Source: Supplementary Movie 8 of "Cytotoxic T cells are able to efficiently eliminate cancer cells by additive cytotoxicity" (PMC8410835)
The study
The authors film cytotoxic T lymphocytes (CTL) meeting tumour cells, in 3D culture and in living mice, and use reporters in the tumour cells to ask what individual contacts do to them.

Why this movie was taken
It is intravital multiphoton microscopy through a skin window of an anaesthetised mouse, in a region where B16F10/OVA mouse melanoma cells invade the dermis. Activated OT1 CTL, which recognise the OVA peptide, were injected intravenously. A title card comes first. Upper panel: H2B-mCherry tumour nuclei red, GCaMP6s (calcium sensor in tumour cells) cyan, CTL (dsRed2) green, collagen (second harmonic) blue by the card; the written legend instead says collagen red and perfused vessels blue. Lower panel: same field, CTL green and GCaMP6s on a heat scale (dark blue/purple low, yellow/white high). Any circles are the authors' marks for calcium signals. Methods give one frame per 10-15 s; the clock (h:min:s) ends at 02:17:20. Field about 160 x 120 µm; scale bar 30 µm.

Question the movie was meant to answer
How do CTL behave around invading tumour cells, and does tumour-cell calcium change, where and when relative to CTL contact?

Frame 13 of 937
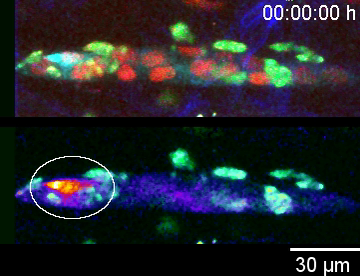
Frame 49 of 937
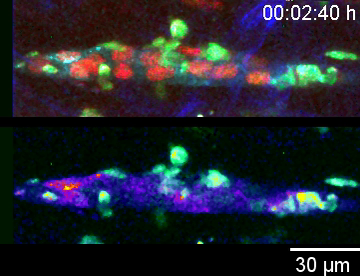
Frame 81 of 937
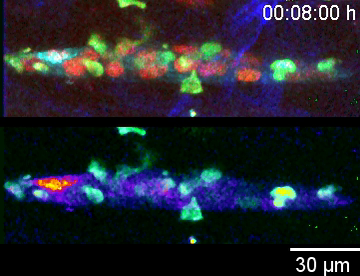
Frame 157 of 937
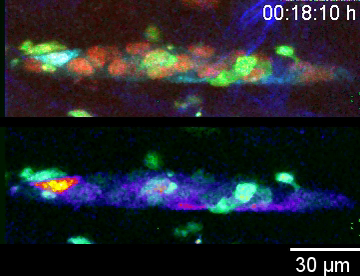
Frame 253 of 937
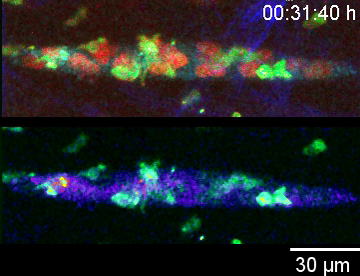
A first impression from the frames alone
Strong calcium loads come mostly from two fixed loci, although CTL visit the whole strand. Across the sampled times, most strong tumour GCaMP6s loads fall in the tip pair (0:00-2:09) or at one mid-strand border site. That site is high at 40:20, 58:40, 1:10:20, 1:41:40 and 1:50:40, at nearly the same place each time. CTL also cover many other cells, apparently without comparable loads. If perforin hits set the pattern, loads should follow CTL density. Two persistent hot spots instead suggest that target state (excitability, poor repair, more OVA presentation or higher reporter level) decides who flares. One flank also seems favoured mid-strand, perhaps because that cell faces the matrix. That calcium can oscillate without CTL is established; the target-state explanation is inference.

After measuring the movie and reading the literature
A few tumour cells make most calcium flashes
In one strand of melanoma cells patrolled by killer T cells, most strong calcium flashes come from a few tip cells and one mid-strand spot and do not follow how much T cells cover each place, but the movie cannot tell whether this reflects the tumour cells' state, their brightness, or uneven hits.

What decides cause could not be tested: no perforin-deficient, non-cognate or T-cell-free in vivo movie exists here, and a flat, colour-scaled display shows cover, not synapses. What follows concerns one strand.

Killer T cells crawl along melanoma cells in the dermis. The first reader saw strong calcium signals from two fixed places although T cells visit everywhere, and suggested tumour-cell state decides who flares.

The concentration is seen: 56 of 61 strong rises lie at the tip or one lower mid-strand site. It weakens to 70% of 155 or 87% of 47 events when scored against local baseline, and these regions are half the strand. "Two fixed loci" is too simple. The tip is at least two cells, an inner one bright early and the outermost later. The mid site is one cell in frames 465-667, but earlier and later flashes lie beside its nucleus and vary separately.

I reran the contact test using only frames where each place was visible. Event time does not follow T-cell contact with any of three detectors (rho -0.15 to 0.10). At equal contact status the sites still differ: mid-strand 9% with and 18% without contact, elsewhere about 1% in both. This fits a target-side difference. Against it, outside the tip event time follows resting brightness (rho 0.77; 0.47, p=0.07, when relative), peak-to-baseline ratio is only slightly higher mid-strand than elsewhere, and the tip is somewhat more active with contact. In Movie 7, hot signal sits in two steadily bright cells but also correlates with T-cell occupancy (rho 0.31).

Two of 14 mid-strand peaks, three minutes apart, had no T cell detected within 5.7 um. An out-of-plane T cell or an earlier hit could explain them; spontaneous spikes are another option, since the paper plots them without T cells in Supplementary Fig. 3c.

Much is already in print. Fig. 6g appears to circle and plot these same places, and Fig. 6i shows half of cells with no event and about 40% with several. A liver study, opened, reports spontaneous influxes without transferred T cells and prolonged influx in 41% of exposed B16 cells. What is left is a site-by-site comparison with T-cell contact in one strand. I judge target-side difference the likeliest reading (about 0.45), uneven hits next (0.3), brightness or optics alone 0.2.

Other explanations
(1) Uneven or history-dependent CTL hits, about 0.3. For: perforin dependence in vitro and 80% of in vivo events contact-associated; 11 of 14 mid peaks have CTL pixels within 2 um of the cell box; only about 29% of contacts evoke events (Fig. 6h), so uneven hits on a few cells are expected. Against: no relation to cover; mid rate not higher with contact (9 vs 18%). Contact in a flat display is not a synapse, and CTL may lie out of plane.
(2) Brightness, depth or display scaling as main cause, about 0.2. For: rho 0.77 with baseline outside the tip, weakening to 0.47 when relative; signal declines through the movie (tip 104 to 40); Movie 7 pattern. Against: at matched contact the mid site still exceeds elsewhere with the relative detector (3.6 vs 0.5%), and its baseline (48-59) is only moderately above the 29-49 of neighbours.
(3) CTL bleed-through, dying cells, registration or circle remnants, about 0.05. The mid nucleus stays intact through its flashes; the right-hand CTL clump was excluded.

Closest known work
PMC7681101 (opened, passages read) is the nearest other paper: intravital calcium imaging of B16-OVA with OT-I CTL in liver; spontaneous short influxes (<30 s) without transferred CTL; prolonged influx in 41% of exposed cells, called heterogeneous. Same: only some targets respond and some flashes need no CTL. Differs: liver, no strand, no same-cell recurrence map against CTL cover in the passages read.
PMC8410835 (source, opened): plots both loci and per-cell event classes; does not normalise by contact or baseline.
Left as new: only the site-by-site comparison with CTL contact in this one strand.
Abstracts only: PMC4785227 (melanoma lysosome burst neutralises perforin), PMC7793284 (models of susceptibility rising with CTL contacts), PMC10869718 (softness and perforin).

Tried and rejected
Earlier rho=-0.50 (events vs CTL cover) and bin p-values: biased by masking and non-independent; replaced by a check. Onset-triggered CTL cover: no rise, but masked at detection. CTL proximity vs time-shift null: mid 0.74 vs 0.75, tip 0.59 vs 0.60; low power. Within 5 px, observed is below the null at every site (0.30 vs 0.41, 0.37 vs 0.56, 0.39 vs 0.50), attributed to masking. Mid flash rate in CTL-free frames 0.15 vs 0.03: only 2 peaks in about 13 frames. Mid rate higher without contact (18 vs 9%): 27 frames of 150, and contact hides pixels, so not claimed as suppression. Nuclear tracking fragmented (29 long fragments), so true events per cell were not obtained. Brightness shift tests over all bins were not significant (p 0.06-0.23).

